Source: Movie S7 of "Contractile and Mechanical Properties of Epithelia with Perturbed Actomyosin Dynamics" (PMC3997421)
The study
The authors study dorsal closure in living Drosophila embryos, when the amnioserosa, an epithelium filling a dorsal gap in the epidermis, contracts its cells' apical surfaces. They alter myosin phosphorylation or actin polymerization in this tissue and examine cell contraction, mechanical properties (by laser cuts) and the cytoskeleton.

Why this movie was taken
It is part of the description of the actin cytoskeleton in perturbed embryos, alongside wild type and other genotypes filmed separately. The embryo is ASGal4/UASDiaCA: a constitutively active form of the formin Diaphanous, which promotes linear actin polymerization, is expressed in the amnioserosa. The reporter is sGMCA, the actin-binding domain of Moesin fused to GFP, which shows F-actin (greyscale, brighter means more signal). Single panel, no laser cut mentioned. Frames are 10 s apart; the printed clock runs from 0 to 590 s. Scale bar 20 µm. Exact stage, orientation and imaging depth are not stated for this movie.

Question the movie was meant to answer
Where is F-actin in these amnioserosa cells, and how do it and the cells' apical areas behave over time?

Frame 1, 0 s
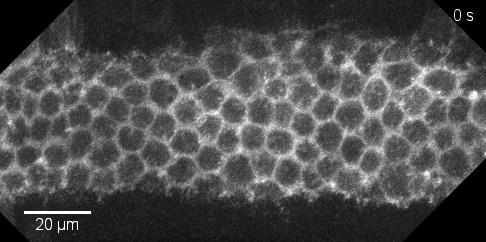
The amnioserosa is a single-layered epithelium that fills the dorsal gap in the embryo's epidermis. In wild type, each cell carries a contractile actomyosin network across its apical surface and a belt of actin at its junctions. Myosin pulls on these filaments in pulses lasting a few minutes, so apical areas oscillate and then shrink, helping draw the epidermal flanks together. Here, constitutively active Diaphanous should keep nucleating and elongating unbranched filaments, testing how excess linear actin changes where F-actin sits and whether cells still pulse and contract.

At the start, F-actin is concentrated around the cell perimeters. sGMCA marks broad, diffuse bands where neighbours meet, thickest at many vertices, while most medial apical regions are dim. A few cells hold more medial F-actin, with a grainy or punctate mesh, so the medial pool is reduced relative to the cortex rather than absent. The cells are compact and rounded, mostly about 7–10 µm across, which probably reflects tension or stiffness in a thickened cortex, though already contracted apices or a focal plane slightly below the apical surface could contribute. The dark flanks show no clear epidermal actin cable, so closure itself cannot be judged here. One frame cannot show pulsing; area changes over the next minutes will.

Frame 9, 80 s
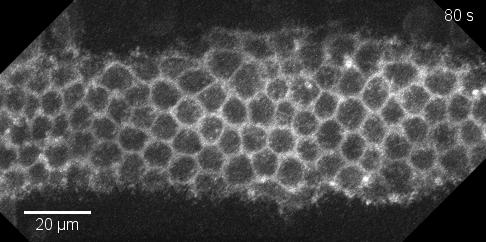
The amnioserosa cells are remodelling small pools of F-actin while the tissue-scale cortex holds steady. Over 80 s the thick perimeter bands persist, neighbours stay the same, and most apices keep nearly the same area: central outlines narrow by only about 2% at the median, and none changes by more than 15%.

The medial pool changes faster. One cell that began with a dense medial mesh dims in its centre within about 30 s, while its outline shrinks by only about a tenth. In a large cell near the amnioserosa margin, a small hollow body about 2 µm across appears at 20 s, closes into a compact spot at 30 s, fades over the next 20–30 s and is gone by 80 s. By then another cell carries a similar hollow medial body, and bright foci sit at a few junctions near the margin.

The hollow start suggests actin coating a vesicle, pit or small protrusion that then collapses; local filament bundling remains possible for the foci that look solid throughout. They are too small and scattered to resemble a contractile network sweeping across an apex. Wild-type pulses last a few minutes, so 80 s is too short to say pulsing is lost.

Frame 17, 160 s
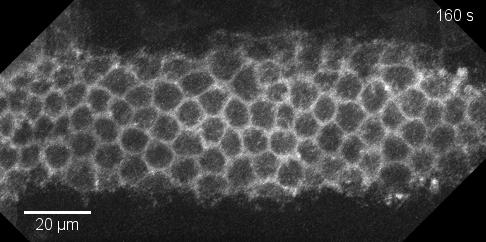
The amnioserosa cells are concentrating F-actin into longer-lived foci, some at the tissue margin, while the thick perimeter cortex persists. In one cell, the hollow medial body seen at 80 s closes into a compact spot by 100 s, which lasts until about 150 s and is gone at 160 s. Its apex stays at about 71–73 µm² throughout, so this assembly is apparently not driving a contraction. Foci therefore last up to about a minute, longer than the earlier example.

At the margin, one punctum brightens and briefly looks ring-like, while on the opposite flank rounded, F-actin-rich bodies, some with dim centres at 130–150 s, gather into a short projection by 150–160 s. Excess Diaphanous activity could be building actin-rich protrusions or coating blebs or vesicles; sGMCA alone cannot separate these.

Across the sheet, neighbours stay together and area changes are small and uncoordinated. A large marginal cell flattens, but a shift in focal plane could contribute. Weak or slow pulsing remains possible.

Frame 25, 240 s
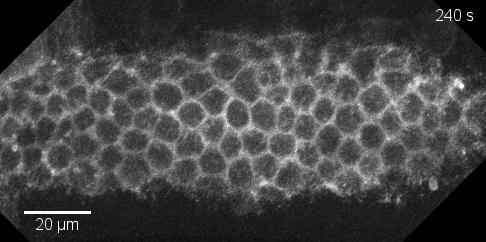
The amnioserosa cells keep redistributing F-actin locally without a clear tissue-wide contraction. The record now spans about one typical wild-type pulse period, yet most central apices still have nearly their starting areas (about 6% smaller at the median) and the same neighbours. This makes strong, frequent pulsing less likely, although slow or low-amplitude cycles could still be present. In one cell, the grainy medial mesh thins by 230–240 s, leaving a darker, slightly rounder centre within a clear cortical ring, so medial filaments still turn over or move out of the imaged plane.

At one margin, an actin band along a marginal cell, present from the start, is brightest around 180–220 s and still strong at 240 s, so it outlasts the medial foci; another band under the large marginal cell breaks into fragments by about 220 s. On the opposite flank, the projection draws into a compact, bright knob. A marginal body resolves by 210 s into a roughly 3 µm shell with a dimmer centre, favouring an actin-coated bleb, vesicle or cell fragment over a solid filament bundle. The large marginal cell becomes indistinct, but focus loss could explain this; it is not evidence of contraction.

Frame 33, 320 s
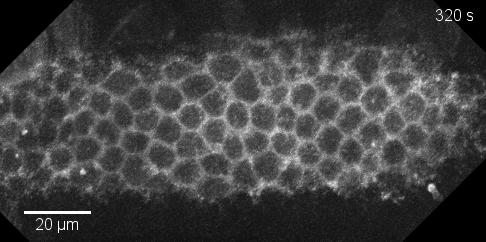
The amnioserosa cells still build F-actin foci locally rather than contracting together, but a few apices now change area on their own. Most central apices stay within 15% of their starting areas and keep their neighbours to 320 s. One cell widens from about 61 to 77 µm² from 240 s, and another begins to widen at about 280 s. These look like slow, single excursions rather than repeated pulses.

In one large cell, a medial spot appears at 260 s, loosens into faint grains by 290 s and flickers back weakly at 320 s, with no apical shrinkage. Nearby, F-actin gathers from about 270 s where two cells meet, and a focus lasts there to 320 s. One bordering apex narrows by about a sixth while the other does not. This could be a weak, one-sided contraction, or a shift of the true border within thick actin.

Near one end of the tissue, compact puncta last 50 s or more, so foci are not all brief. At the margins, the bright knob disperses by 270 s, and the persistent actin band dims but still arcs along its cell. The actin shell stays round until about 290 s, then by 310 s becomes a bright head with a tail, more like a deforming bleb or cell fragment than a rigid bundle.

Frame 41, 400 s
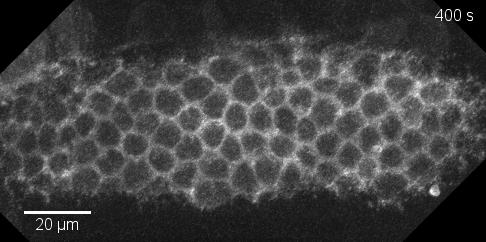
The amnioserosa cells are shifting F-actin between apex and cortex, and some areas change slowly but clearly. A small central cell keeps a grainy medial mesh and a steady area until about 320 s; its mesh then clears by 360–370 s as its outline widens by more than a third, from about 49 to 67 µm² at 400 s, while an adjacent cell narrows by about a tenth. Because the whole outline moves, this is probably one apex relaxing against its neighbour rather than only actin leaving the medial region. Another central cell clears its mesh within a brighter cortical ring by 390–400 s.

The narrowed cell beside the one-sided focus stays small while the focus flares near 350 s, fades, and re-forms as a hollow body at the contact by 400 s. Its area does not follow the focus, which points to a recurrent site of actin assembly rather than a contraction pulse.

Along one flank at one end of the tissue, a group of cells loses its clear cortical outlines, leaving dim, grainy signal by 400 s. These apices may be tilting, sinking or tucking below the imaged plane; contraction cannot be inferred. Near the other end, a large marginal apex comes back into view where one had become indistinct, as expected of a focus shift. A marginal cell bulges outward from about 350 s. The head-and-tail body retracts its tail and ends compact, as expected of a deformable bleb or cell fragment. The sheet still shows no coordinated contraction.

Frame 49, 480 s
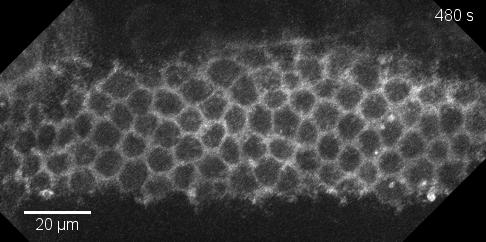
The amnioserosa cells now assemble some of the brightest F-actin foci of the movie at cell contacts near one end of the tissue, still without contracting around them. At one junction, a body with a dim centre at 400–420 s closes by 430 s into an intense focus about 2–3 µm wide, stays bright to 450 s, then dwindles to a dot by 480 s. The bordering apices change by only about 10%, and in different directions. The hollow-to-solid sequence suggests an actin coat collapsing around a vesicle or small bleb, possibly fed by active Diaphanous; a protrusion crossing the focal plane is the alternative. Smaller foci appear by 430–440 s in nearby marginal cells and persist, and others form at another contact by 470–480 s.

The marginal shell reopens with a dim centre by 420–430 s, then compacts again, which supports an actin-coated, deformable body. The bulging marginal cell loses its broad outline after about 440 s, through retraction or focus loss.

Most central apices change little over this interval, but not all. The cell that widened earlier reaches about 75 µm², half again its starting area, and another widens from about 44 to 61 µm² between 410 and 480 s. Such slow, unsynchronised swings show that the thick cortex still allows deformation.

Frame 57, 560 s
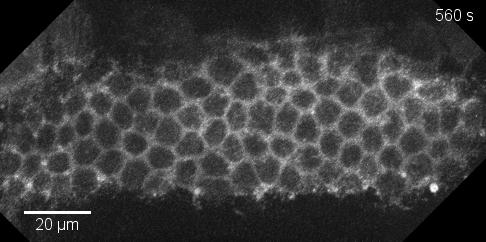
The amnioserosa cells still turn over F-actin foci locally, and their slow area changes remain uncoordinated. Of the junctional foci described at 480 s, the dwindling dot disappears by 510 s. At a nearby contact, a focus stays bright to about 520 s, opens into a faint ring at 530 s and is lost by 560 s, again without clear constriction of the bordering apices. A marginal cell's medial focus fades by 550 s, while a spot at its border lingers, so relocation or separate assembly is possible.

The two central neighbours that changed oppositely by 400 s now reverse: the one that had widened narrows by about a sixth, and the one that had narrowed widens by about a sixth. Their outlines move with their clear centres, so this fits slow mechanical exchange across the shared border over several minutes. Other cells regain grainy medial F-actin, so the medial pool is still dynamic.

At one end, the flank cells that lost their outlines have not recovered; only dim, grainy signal remains there. One marginal cell elsewhere flattens from 510 s and is indistinct by 550 s. In both places, contraction or tucking under cannot be separated from tilting out of focus. The marginal shell opens and stretches, rounds up with a dim centre at 550 s, then compacts, again favouring a deformable actin-coated body.

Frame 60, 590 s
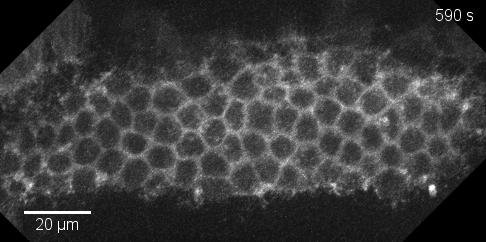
The amnioserosa cells again form small, ring-like F-actin structures near one end of the tissue. By 580 s, sGMCA outlines bodies about 2 µm wide with dim centres; one at a cell border is a clearer ring by 590 s, while another near the tissue end loses its ring shape. With the hollow bodies seen earlier, this suggests that at least some foci are actin coats on vesicles or small blebs rather than solid filament bundles. In Drosophila salivary glands, Diaphanous is proposed to build the first, linear actin coat on fused secretory vesicles [PMC10038153]; here that link is a guess. The compact marginal body again extends a short tail from 580 s.

Bordering apices do not clearly constrict around these rings. After almost 10 min, the central cells keep their thick F-actin cortices and all their followed contacts. Their summed area is only about 6% below the start: about two-thirds stay within 15%, and the rest drift wider or narrower without a shared rhythm. Weak, slow fluctuations therefore persist without strong, coordinated contraction. Active Diaphanous probably favours a stable cortex over productive medial contraction. This need not mean less myosin: in other work it raised myosin levels in the amnioserosa [cited in PMC9102720], and myosin was not imaged here.

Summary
The amnioserosa normally helps close the dorsal gap when myosin pulls on apical actin, making cell areas pulse and shrink. Here, active Diaphanous should supply excess linear filaments, and the cells keep most F-actin in thick perimeter cortices from 0 to 590 s. Central cells keep all their followed contacts, and their summed area falls by only about 6%. About two-thirds end within 15% of their starting areas; the others drift wider or narrower, slowly and out of step. One small cell clears its medial mesh and widens by half between about 320 and 480 s while a neighbour narrows, and by 560 s both have reversed direction.

The smaller actin pools are more dynamic. Medial meshes thin and return, and foci last from about 20 s to over a minute. Several begin as hollow bodies about 2 µm wide and close into compact foci (20–30 s, 80–100 s, 400–430 s), without clear constriction of bordering apices; further rings form by 580–590 s. At the margins, actin-rich bodies project, round up and deform. Along one flank at one end, cells lose their outlines from about 320 s to the end, through tilting, sinking or tucking under. Excess linear actin probably stabilises the cortex more than it powers contraction, but neither myosin nor tension was measured here.

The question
The movie answers most of the question. F-actin is concentrated in broad bands around cell perimeters, with a weaker, grainy medial pool in some cells; the 0, 160, 320, 480 and 590 s frames show this clearly. In the paper's wild-type sGMCA movie the contrast between borders and apices is lower. The cortex persists while medial mesh and foci turn over. Apical areas fluctuate slowly, by about 20% in a typical cell over 10 min, without neighbour coordination or clear shrinkage around foci; compare 0–240 s with 320–590 s. In the paper's cadherin-labelled movies, apices of this genotype vary by about 13% over 10 min, while eight well-outlined wild-type apices vary by about 40%, several rising and falling repeatedly, so pulsing is strongly damped. One embryo per genotype, possible stage differences and thick cortices that blur edges limit the comparison, and focus shifts affect marginal cells.

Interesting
First, hollow F-actin bodies about 2 µm wide recur through the movie and often close into bright foci. They could be actin coats on vesicles, pits or blebs. I am confident of the hollow outlines, but unsure of their identity. Imaging sGMCA with membrane, endosomal and secretory markers in rapid z-stacks would distinguish these.

Second, a very bright junctional focus rises and fades over roughly 100 s without clear constriction (400–510 s). Actin assembly may be uncoupled from myosin pulling there. Confidence is moderate, because a bleb crossing the focal plane could look similar. Imaging myosin together with F-actin and segmented cell areas, including in wild type, would test this.

Third, a marginal actin-rich body changes from shell to head-and-tail and back to a compact form (210–590 s). It could be a bleb, an extruding cell or a detached fragment; deformation is clear, but origin is not. Membrane and nuclear markers, a caspase reporter and z-stacks would show whether it stays attached, contains a nucleus or is dying.

